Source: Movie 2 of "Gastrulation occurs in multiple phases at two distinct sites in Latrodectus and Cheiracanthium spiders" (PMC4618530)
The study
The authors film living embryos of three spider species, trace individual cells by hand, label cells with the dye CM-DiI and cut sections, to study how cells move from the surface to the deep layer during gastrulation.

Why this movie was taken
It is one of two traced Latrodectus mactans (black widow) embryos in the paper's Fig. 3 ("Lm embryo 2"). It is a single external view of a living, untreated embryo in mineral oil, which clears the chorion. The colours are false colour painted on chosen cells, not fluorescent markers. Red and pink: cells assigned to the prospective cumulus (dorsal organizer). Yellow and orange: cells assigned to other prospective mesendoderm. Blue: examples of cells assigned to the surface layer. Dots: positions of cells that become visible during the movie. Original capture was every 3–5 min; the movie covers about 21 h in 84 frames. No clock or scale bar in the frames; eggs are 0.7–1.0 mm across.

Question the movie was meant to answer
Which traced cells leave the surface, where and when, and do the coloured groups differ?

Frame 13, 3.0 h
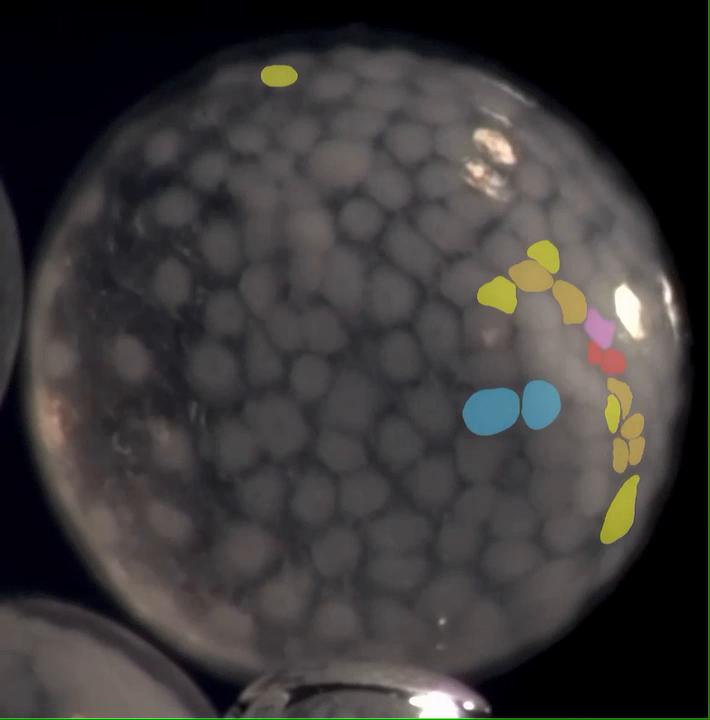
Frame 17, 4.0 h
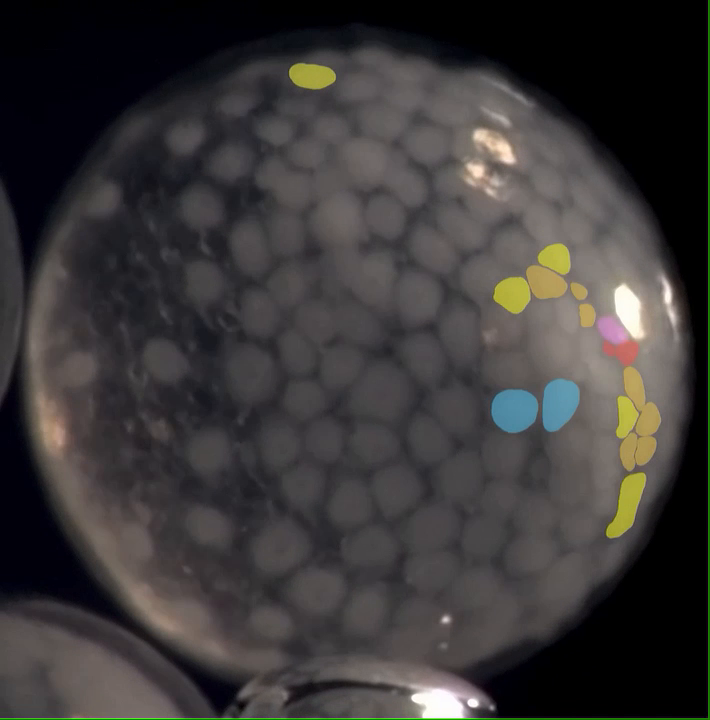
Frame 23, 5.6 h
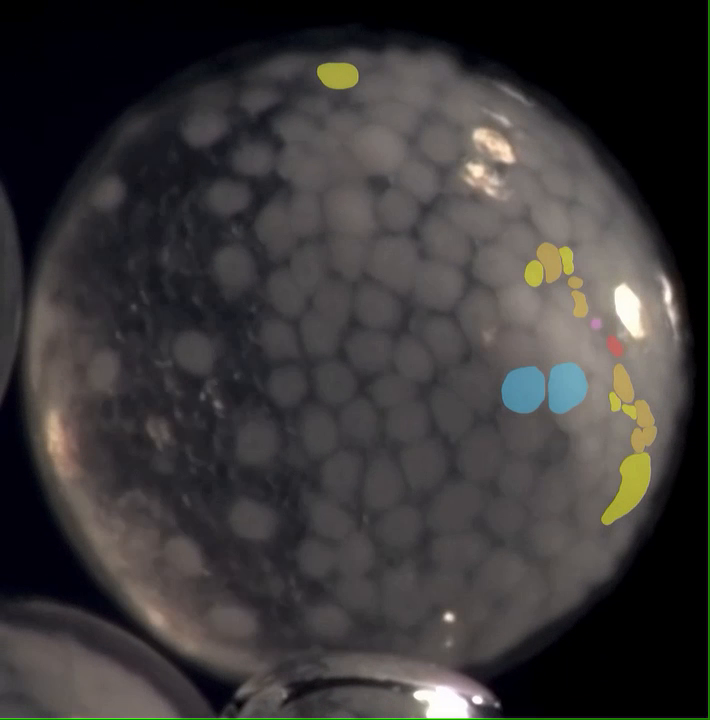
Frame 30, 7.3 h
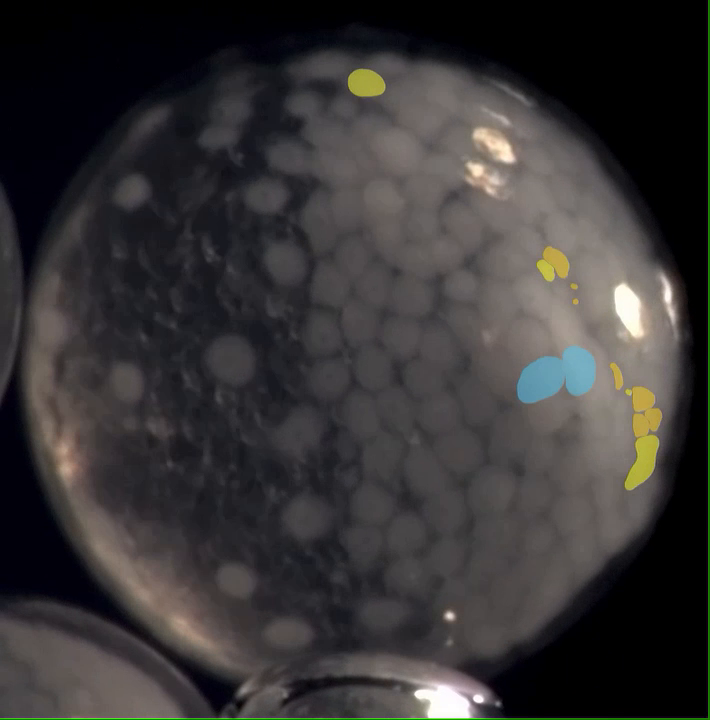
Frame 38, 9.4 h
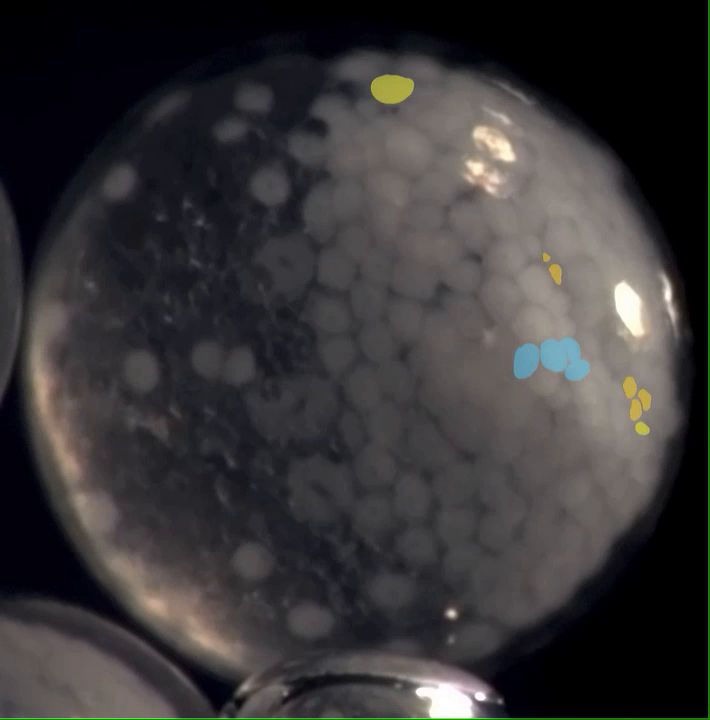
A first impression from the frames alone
Division near the ingression site may be followed by loss of exposed area, while division elsewhere is not. Seen: three later mesendoderm divisions near the former cumulus site (about 3.8-4.0, 4.8 and 8.3 h) leave daughters that together expose much less surface than the mother did, and most of these daughters later vanish. The mesendoderm divisions at about 1.0 h, the surface-assigned divisions at 8-9 h and the distant mesendoderm division at 11.4 h leave broad daughters. Inference: mitosis does not send cells inward by itself, but in cells already competent by time and place, mitotic rounding or loss of apical anchorage may start or speed entry. Alternatively, division and constriction simply coincide in time. The cumulus-assigned cells leave without a visible division, so this would be a second mode of entry. Only three divisions support it, and the outlines are hand-painted near the limb.

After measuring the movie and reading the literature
Spider cells enter with or without dividing
In one black widow spider embryo, three traced cells near the entry site divided and lost exposed surface, but four others shrank and vanished with no further division drawn, so division is not shown to be what sends these cells inward.

What decides the matter was not available: no mitosis block, no marker of mitotic entry and no direct view of apical junctions. Cause is therefore untested; what follows concerns hand-painted outlines in one embryo, plus one measured division in a second.

Mesendoderm cells near the blastopore shrink and leave the surface. The first reader proposed that division may start or speed this. All three named divisions are present, with daughters first drawn at frames 17, 20 and 34. Daughters together cover 0.70, 0.59 and 0.78 of the mother's recent area, against 0.92-1.00 for surface-assigned and distant divisions. The contrast is genuine, though early mesendoderm divisions on the right limb roughly conserve area.

Division is not needed to vanish: 4 of 4 near-site lineages followed without a further drawn division also shrink and disappear. Over the same four-frame windows their loss overlaps that of the dividers: 0.58-0.84 at frame 17, 0.66-1.24 at frame 20, 0.17-0.27 at frame 34. Unseen vertical divisions could hide among them.

Whether division adds something is mixed. Against it, the frame-34 mother had already lost 76% of her area and lost no more on dividing. In the second embryo, the one resolved mother fell from about 950 to 197 px before her two daughters appeared, totalling 200, 174 and 168 px. For it, two-frame windows at frames 17 and 20 fall more steeply (0.69, 0.55) than in the two well-measured neighbours (0.87-1.25). So 2 of 4 measured divisions show a step and 2 do not. The middle yellow step follows an expansion from 897 to 1515 px, and its daughters return to the earlier size, but that expansion lasted about 75 min, long for mitotic rounding. The second-embryo shrinkage may itself overlap mitotic entry, and its neighbour may divide later.

The simplest reading, at about 65%, is that mesendoderm cells constrict and enter with or without dividing. The source already shows apically constricted bottle cells for cumulus and other primitive-plate cells and mostly horizontal mitoses. Gradual apical constriction before ingression is known in mouse, where a helping role for basal division has been proposed. Little is new.

Fig. 3 implies about 25 min per frame and 34 h, not 21 h, so mitosis is barely sampled. A modest accelerating role is not excluded, but the data do not support division as a distinct second mode of entry.

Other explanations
1. Mitosis speeds or starts entry in competent cells (about 20%). For: step at 2 of 3 main-movie divisions (f17, f20), steeper than the two upper neighbours. Against: no step at f34 or in the one second-embryo mother (so 2 of 4 measured divisions); not required in 4 of 4 near-site non-dividers. A modest role is not excluded.

2. Temporary swelling, then return, in middle yellow only (about 40% for that cell). For: 732-897 before, 1247-1515 at f17-19, 745-865 after. Against: three frames is about 75 min, long for mitotic rounding; redrawing or stretching of a limb cell would look the same.

3. Hand painting and limb geometry as the whole cause (about 10%); it surely affects amplitude. For: 12% noise, lower yellow swings 465-5432 px, separate small outlines lose a border strip. Against: sustained loss to disappearance in several lineages and in a second, better-viewed embryo.

4. Vertical division leaving one daughter deep (about 5% as the main cause). For: lower yellow drops 1353 to 610 px over f32-34 with no second daughter drawn; the source shows one vertical spindle. Against: the source reports most mitoses as horizontal. No side view here tests it.

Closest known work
Nearest: PMC4618530 (source, opened by passages): same embryo and cells; reports bottle-cell apical constriction and mostly horizontal mitoses. Not found there: the area-versus-division comparison.

PMC10171865 (opened by passages): mouse primitive-streak cells lose apical area in pulses before ingressing; its discussion cites Mathiah et al. 2020 (not opened) as proposing that basal division facilitates ingression. Same: asynchronous area loss before entry, and the idea that division may help. Differs: mouse, junction imaging.

PMC4029171 (chick ingression) and PMC4982120 (earlier spider germ-disc stage): openings only.

Left as new: only the count that traced L. mactans mesendoderm vanishes both with and without a drawn division; a minor descriptive addition.

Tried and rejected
Raw gated series gave false zeros where orange cells touched (frames 3, 13, 15); split by clustering, and the resulting 1.56 ratio discarded. Right-limb orange compared by raw paint because curvature correction is unstable there. Automatic outline filling in the second embryo merges or fragments small cells and underestimates their area, so only one division was used; its neighbour's daughter count stays ambiguous. My first draft said two of three mothers had lost 69-76% before dividing; withdrawn, because middle yellow had re-expanded to 64% by the frame before division. It also omitted the steeper short-window drops at f17 and f20.

